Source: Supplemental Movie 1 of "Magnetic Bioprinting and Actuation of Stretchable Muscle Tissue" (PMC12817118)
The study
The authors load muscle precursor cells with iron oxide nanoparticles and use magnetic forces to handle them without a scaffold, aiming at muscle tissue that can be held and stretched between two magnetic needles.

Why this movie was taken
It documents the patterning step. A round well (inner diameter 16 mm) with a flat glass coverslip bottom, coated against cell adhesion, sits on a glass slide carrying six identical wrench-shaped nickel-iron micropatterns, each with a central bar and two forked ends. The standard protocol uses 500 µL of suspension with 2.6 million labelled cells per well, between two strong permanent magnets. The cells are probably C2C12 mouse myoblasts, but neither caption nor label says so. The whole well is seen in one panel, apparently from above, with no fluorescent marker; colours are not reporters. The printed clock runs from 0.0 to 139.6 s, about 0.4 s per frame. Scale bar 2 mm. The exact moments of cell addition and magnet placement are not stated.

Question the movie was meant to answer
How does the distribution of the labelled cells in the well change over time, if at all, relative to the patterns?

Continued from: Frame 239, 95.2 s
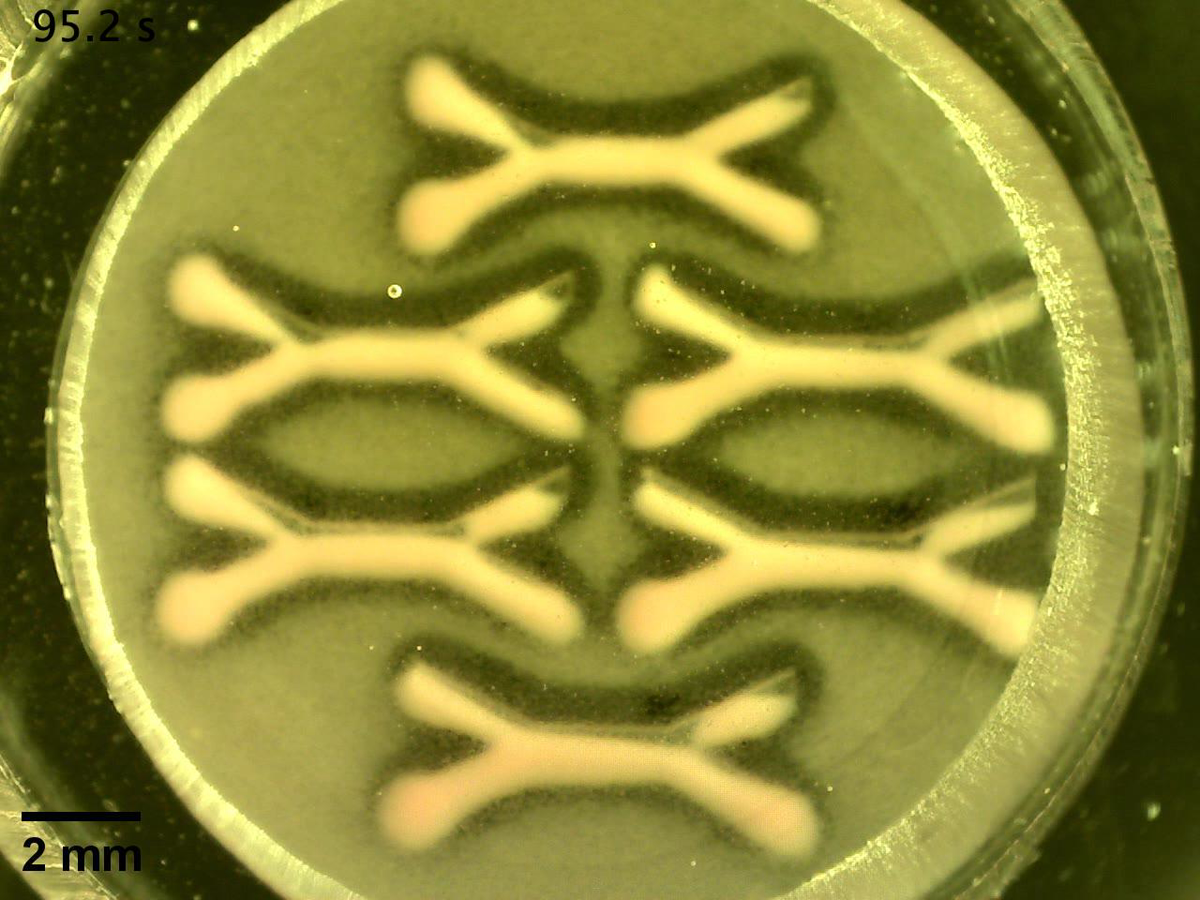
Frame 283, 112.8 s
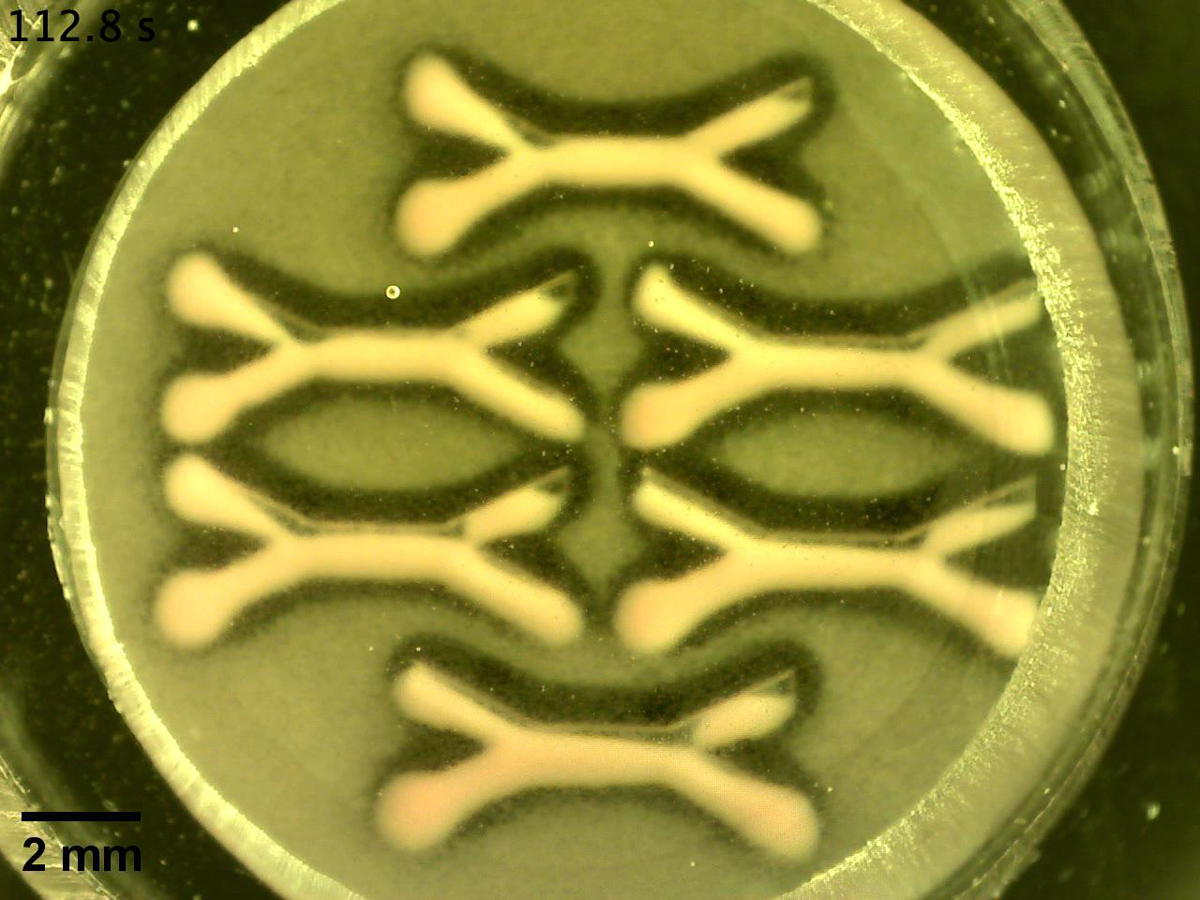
Capture continues close to the metal without extending its reach, slower than before but not finished. Over these 17.6 s the halos lose more grain and darken from about 48% to 40% of the islands' brightness, while the outlines of the lens-shaped islands shift by probably less than 0.1 mm. The dark patch above the bottom wrench's bar stands out less because the surrounding band darkens toward it. That supports the reading that such patches were spots emptied early.

The late arrivals are probably cells that began high in the fluid or carry little iron. In other iron-loaded cell lines, single cells moved toward a magnet at a wide spread of speeds [PMC4019469], so one suspension can hold fast and slow responders.

The thinned bridge between the middle wrenches persists, and the piles keep their footprint, so any added cells are too few to widen them or are stacking on top. Cells beyond the halos may be drifting very slowly in weak gradients, or may have sunk and come to rest on the glass; this view cannot distinguish them. The floating ring moves only about 1 µm/s, so surface flow is delivering few new cells.

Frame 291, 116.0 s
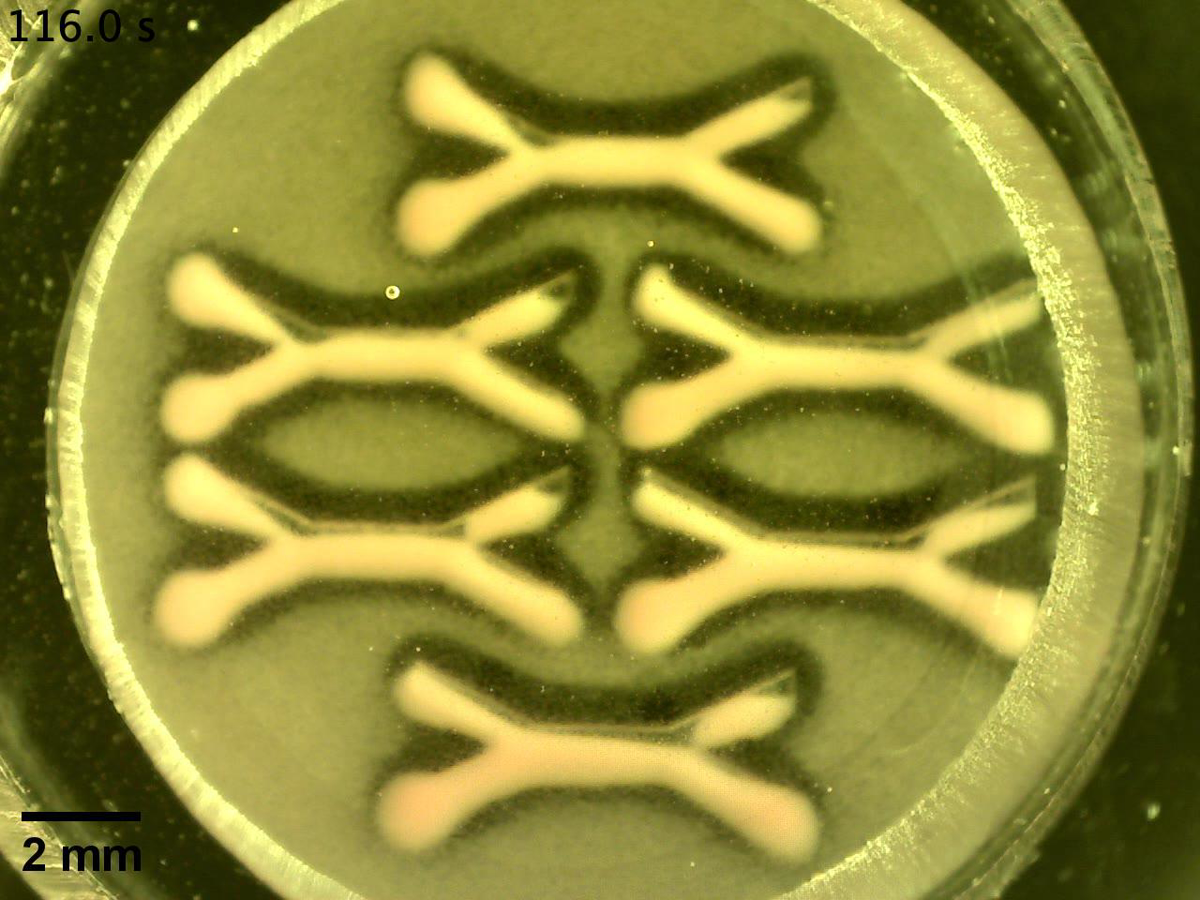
The labelled cells show no resolvable redistribution over these 3.2 s. The halos, the lens-shaped islands, the thinned bridge between the middle wrenches and the cell piles all keep their outlines. At 10 µm/s or less, the cloud's edge would retreat by one or two pixels at most, so slow capture may continue unseen. The slight tone change is shared by cloud and wrenches and does not report cells landing.

The nearly static pattern allows a rough upper estimate of the yield. The piles cover about a fifth of the well floor and, with their halos, between two-fifths and a half. The halos are still about two-fifths as bright as the cloud, and the dark background supplies an unknown part of that, so some cells may remain suspended there. If the suspension began evenly spread at the standard dose and the halos were emptied to their full depth, up to about 1.0-1.3 million cells, near 200,000 per wrench, could have been captured. At least half would then still lie outside the patterns, afloat or settled on the glass. This is a guess from area alone.

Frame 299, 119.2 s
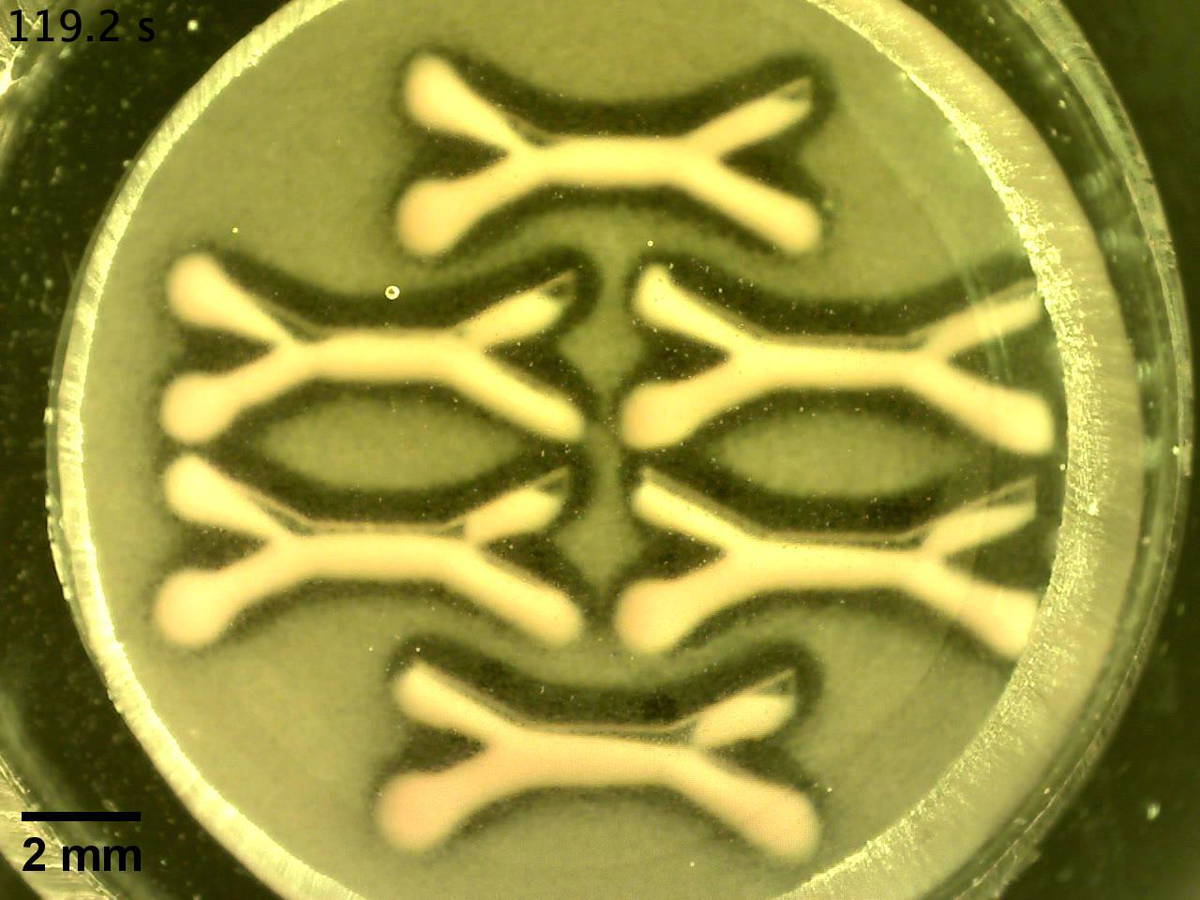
The labelled cells show no resolvable redistribution over these 3.2 s. The halos, the lens-shaped islands, the thinned bridge and the cell piles keep their outlines. At 10 µm/s or less, the cloud's edge would retreat one or two pixels at most, so slow capture may continue unseen. The slight brightening is shared by cells, cloud and well wall, so it does not report new landings.

The standing pattern does show that the fullest piles do not have the widest depletion around them. Beside the swollen fork ends facing the wall, the drained band is only about 0.4 mm wide, against roughly 0.7 mm along the side of the bar with the slimmer arm. Cells heaped past the metal's edge may cover part of that zone, and the pull of a small tip probably fades faster with distance than that of a long edge. A tilted field could contribute too; the frames cannot separate these.

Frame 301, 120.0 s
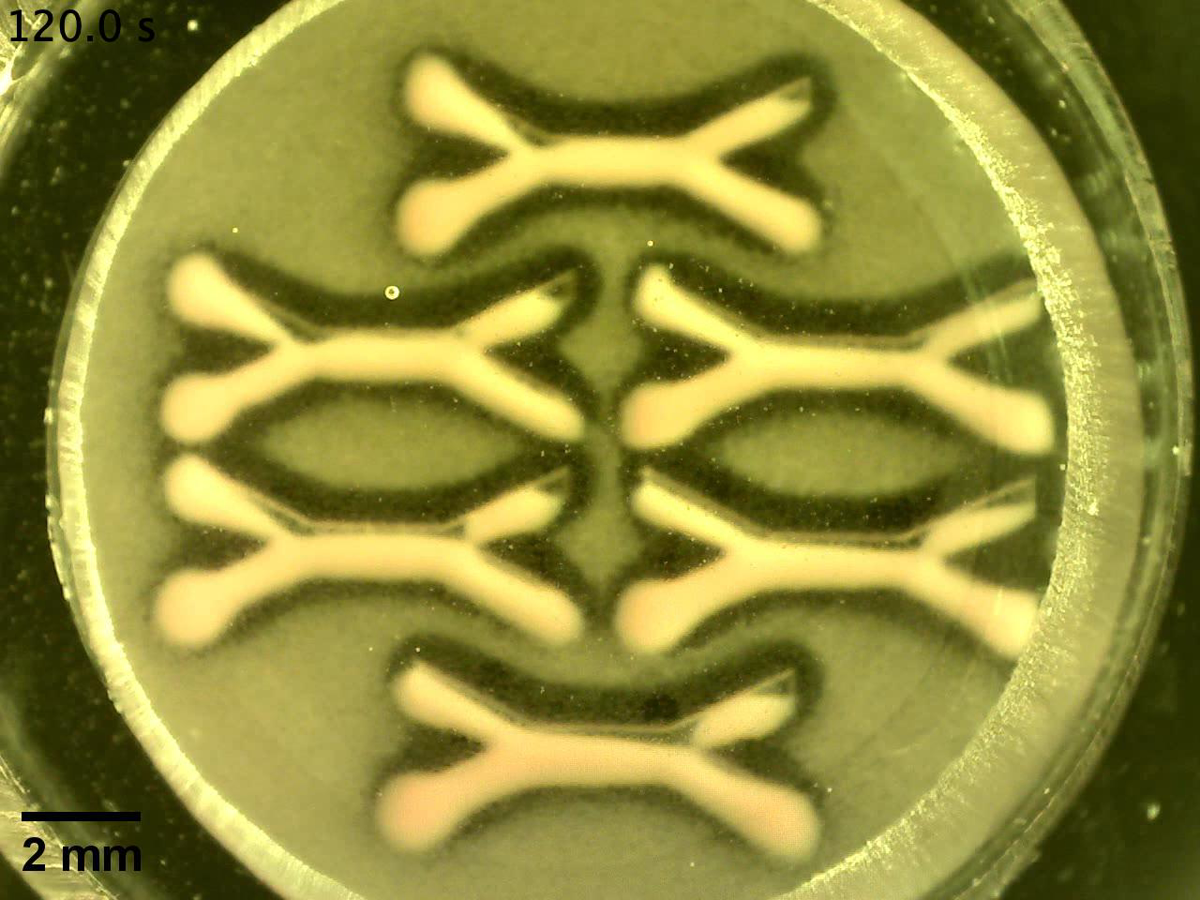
The labelled cells show no resolvable redistribution over these 0.8 s: the halos, lens-shaped islands and cell piles keep their outlines. At 10 µm/s or less, the cloud's edge would move under one pixel, so slow capture may continue unseen. The brief brightening and return is shared by cells, cloud and wall, so it does not report cells landing.

The standing pattern does show that the captured cells stay sorted by wrench. On the side away from where the pipette entered, the fork-end piles of the two stacked wrenches come within roughly 0.2-0.3 mm, yet a dark, drained gap separates them. The wider gap between the middle wrenches still holds a hazy bridge. Opposing pulls alone therefore do not preserve suspended cells; closeness to the metal probably matters more, because steep gradients leave only a very thin balance zone. Keeping the piles apart would help them form six separate tissues, though cohesion is not shown here.

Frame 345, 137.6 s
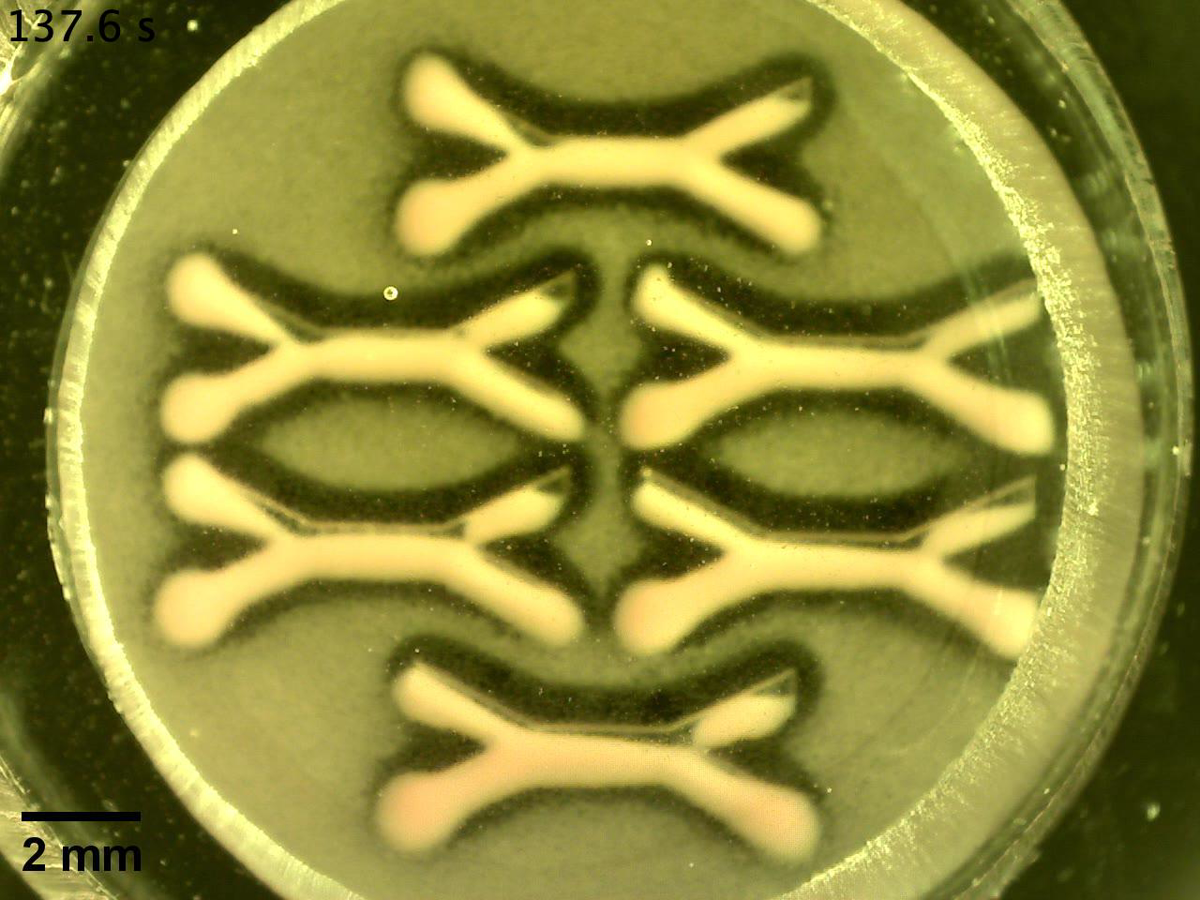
Capture continues at a slowing pace, with each wrench still emptying the zone it commands rather than reaching farther. Over these 17.6 s the halos darken from about 39% to 33% of the islands' brightness. The dark patch above the bottom wrench's bar remains distinct, though its surroundings keep darkening toward it, which still fits a spot emptied early. The lens-shaped islands and the hazy bridge between the middle wrenches keep their shapes. Their edges move probably less than 0.1 mm, so the front averages about 5 µm/s or less, against the tens of micrometres per second inferred early on.

The piles show no clear growth in outline, spreading or shedding, so magnetic force and weight probably still hold them in place. The labelled cells thus took on the wrench outline within about the first 40 s, but the zones around it emptied much more slowly: only about a fifth of the halo darkening seen by now was present at 38 s, and half by about 65 s. Brightness is not a cell count, because a dense cloud can thin before it dims. The cells outside the halos may be limited by weak gradients or by having settled, and this view cannot tell which.

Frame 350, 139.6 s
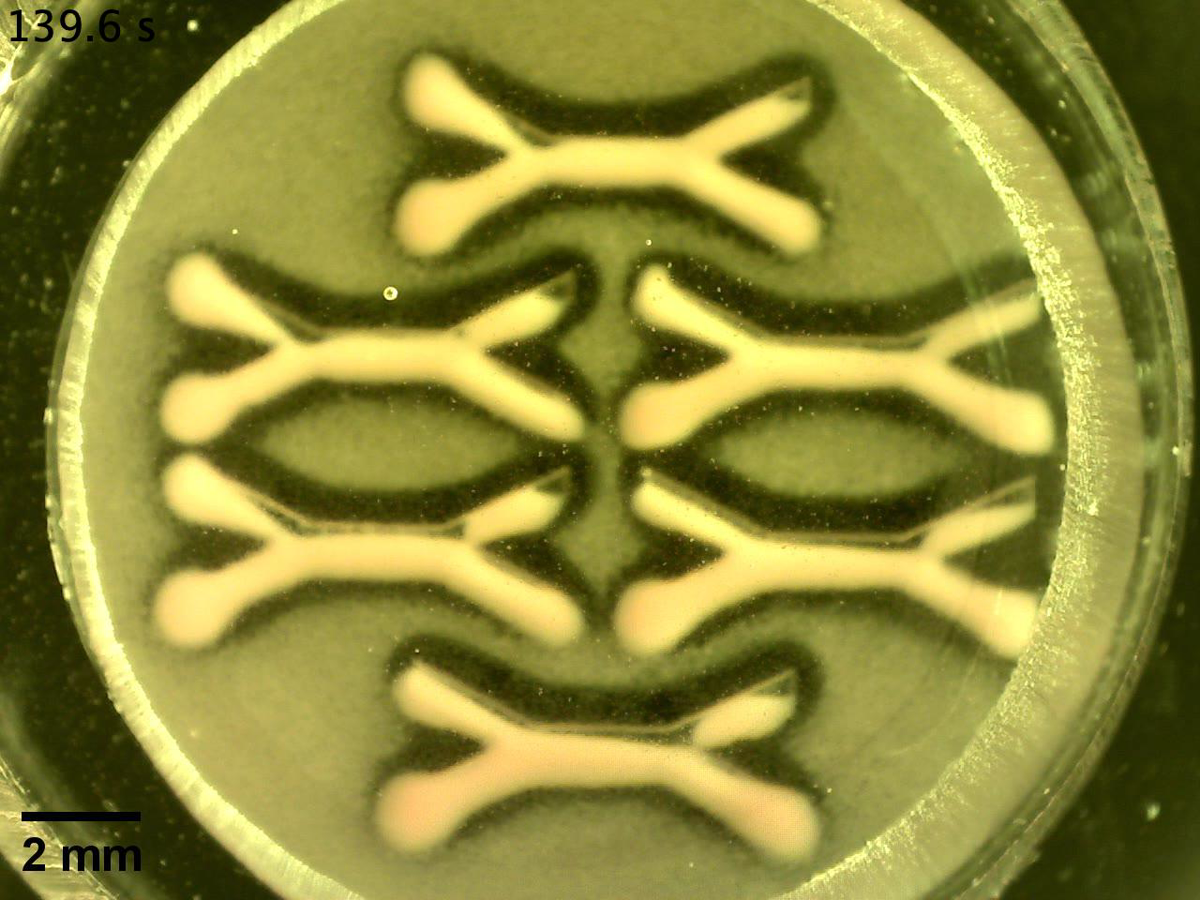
The labelled cells show no resolvable redistribution over these last 2 s. The halos, lens-shaped islands, hazy bridge and cell piles keep their outlines. At about 5 µm/s or less, the cloud's edge would move one pixel at most, so slow capture may continue unseen.

The final pattern does narrow the cause of the lopsided piles. On all six wrenches the same arm holds the smallest pile area, although on the side where the pipette entered the well wall hides part of it, and the bare fine line, where visible, lies on the same side. The bars' bright centres have also moved the same way since the well filled, but by unequal amounts: about 0.07 mm on the top wrench, 0.14-0.22 mm on the middle four and 0.30 mm on the bottom one. Pipette stirring or defects in single patterns would hardly produce this ordered series, and one uniform tilt, or a single oblique angle on piles of equal height, should give equal shifts. A field whose direction changes across the well is therefore probably involved, though perspective may add to it.

The movie ends with six separate, magnetically patterned piles, outlined by about 40 s while their surroundings went on emptying, and with many cells still outside them. It shows gathering only; cadherin-based cohesion and fusion into myotubes would need far longer, typically hours and days in other myoblast cultures.

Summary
Muscle precursor cells, probably myoblasts, carry iron oxide that lets a field gradient pull the whole cell through the fluid against viscous drag. The permanent magnets should magnetise the nickel-iron wrenches, which then draw in nearby cells, while the coating should keep cells from gripping the glass. The well starts dry and bare at 0.0 s. A pipette floods it with suspension at about 4-5 s, and the cells cover it almost evenly by 7.6 s. Slightly thinned patches open in the fork crooks from about 13-16 s and join into halos around every wrench by 38.4 s, as cells pile up on the metal. The early reach, an estimated tens of micrometres per second, is too fast and too wrench-shaped for settling alone. From then on the outlines of piles and halos hardly move, but the halos go on emptying, from about 87% of the cloud's brightness at 38.4 s to 60% at 72.4 s, 40% at 112.8 s and 33% at the end, slowing without a clear plateau. Six separate piles remain, with a persistent cloud beyond their reach. Cohesion and fusion are not shown.

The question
The labelled cells change from a nearly even suspension to six wrench-shaped piles surrounded by depleted halos. The movie answers this clearly for the pattern: compare 7.6, 22.0, 38.4, 72.4, 112.8 and 139.6 s. Two timescales separate: the outlines are laid down within about 40 s, whereas only about a fifth of the final halo darkening is present by 38 s and half by about 65 s. Late arrivals are probably cells that began high in the fluid or carry little iron. It answers only partly how many cells are captured, because brightness is not a cell count in a turbid cloud, and a view from above cannot separate suspended from settled cells. It also lacks an unlabelled or magnet-free control, so magnetic capture is inferred, though strongly, from the shape and speed of clearing.

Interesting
1. The cell piles are lopsided in the same way on all six wrenches: the same arm is slimmest, and fine lines, probably uncovered metal edges, lie along the same side. The offset grows in order across the well, from about 0.07 mm on the top wrench to 0.30 mm on the bottom one. A field whose direction changes across the well could shift the future tissue off its pattern by different amounts. The repeat and the ordering are clear, the cause uncertain; rotating the magnets, then the camera, would separate field from viewing angle, and a field map would show how evenly the wrenches are served.

2. Cells persist in lens-shaped islands between stacked wrenches and near the wall, perhaps half the dose or more by a rough area estimate. Weak gradients, opposing pulls or settling could strand them. I am confident the islands persist, but not why. Side-view imaging, counts of recovered cells, a longer recording and wider wrench spacing would test this.

3. Several fork ends gather swollen piles while the bars stay slimmer, probably because magnetic poles concentrate the field. In another movie of the same study, a compact tissue with four fork arms is brought onto two needles, whose tips sit between the arms, so the forks do serve as anchorage. That tissue is only about 2 mm long against about 7 mm for the piles here, which suggests strong compaction unless a smaller pattern was used. Denser ends could strengthen that grip or limit oxygen. The swelling is clear, its consequence a guess. Confocal thickness maps, viability staining and later myotube alignment and pull tests would help.

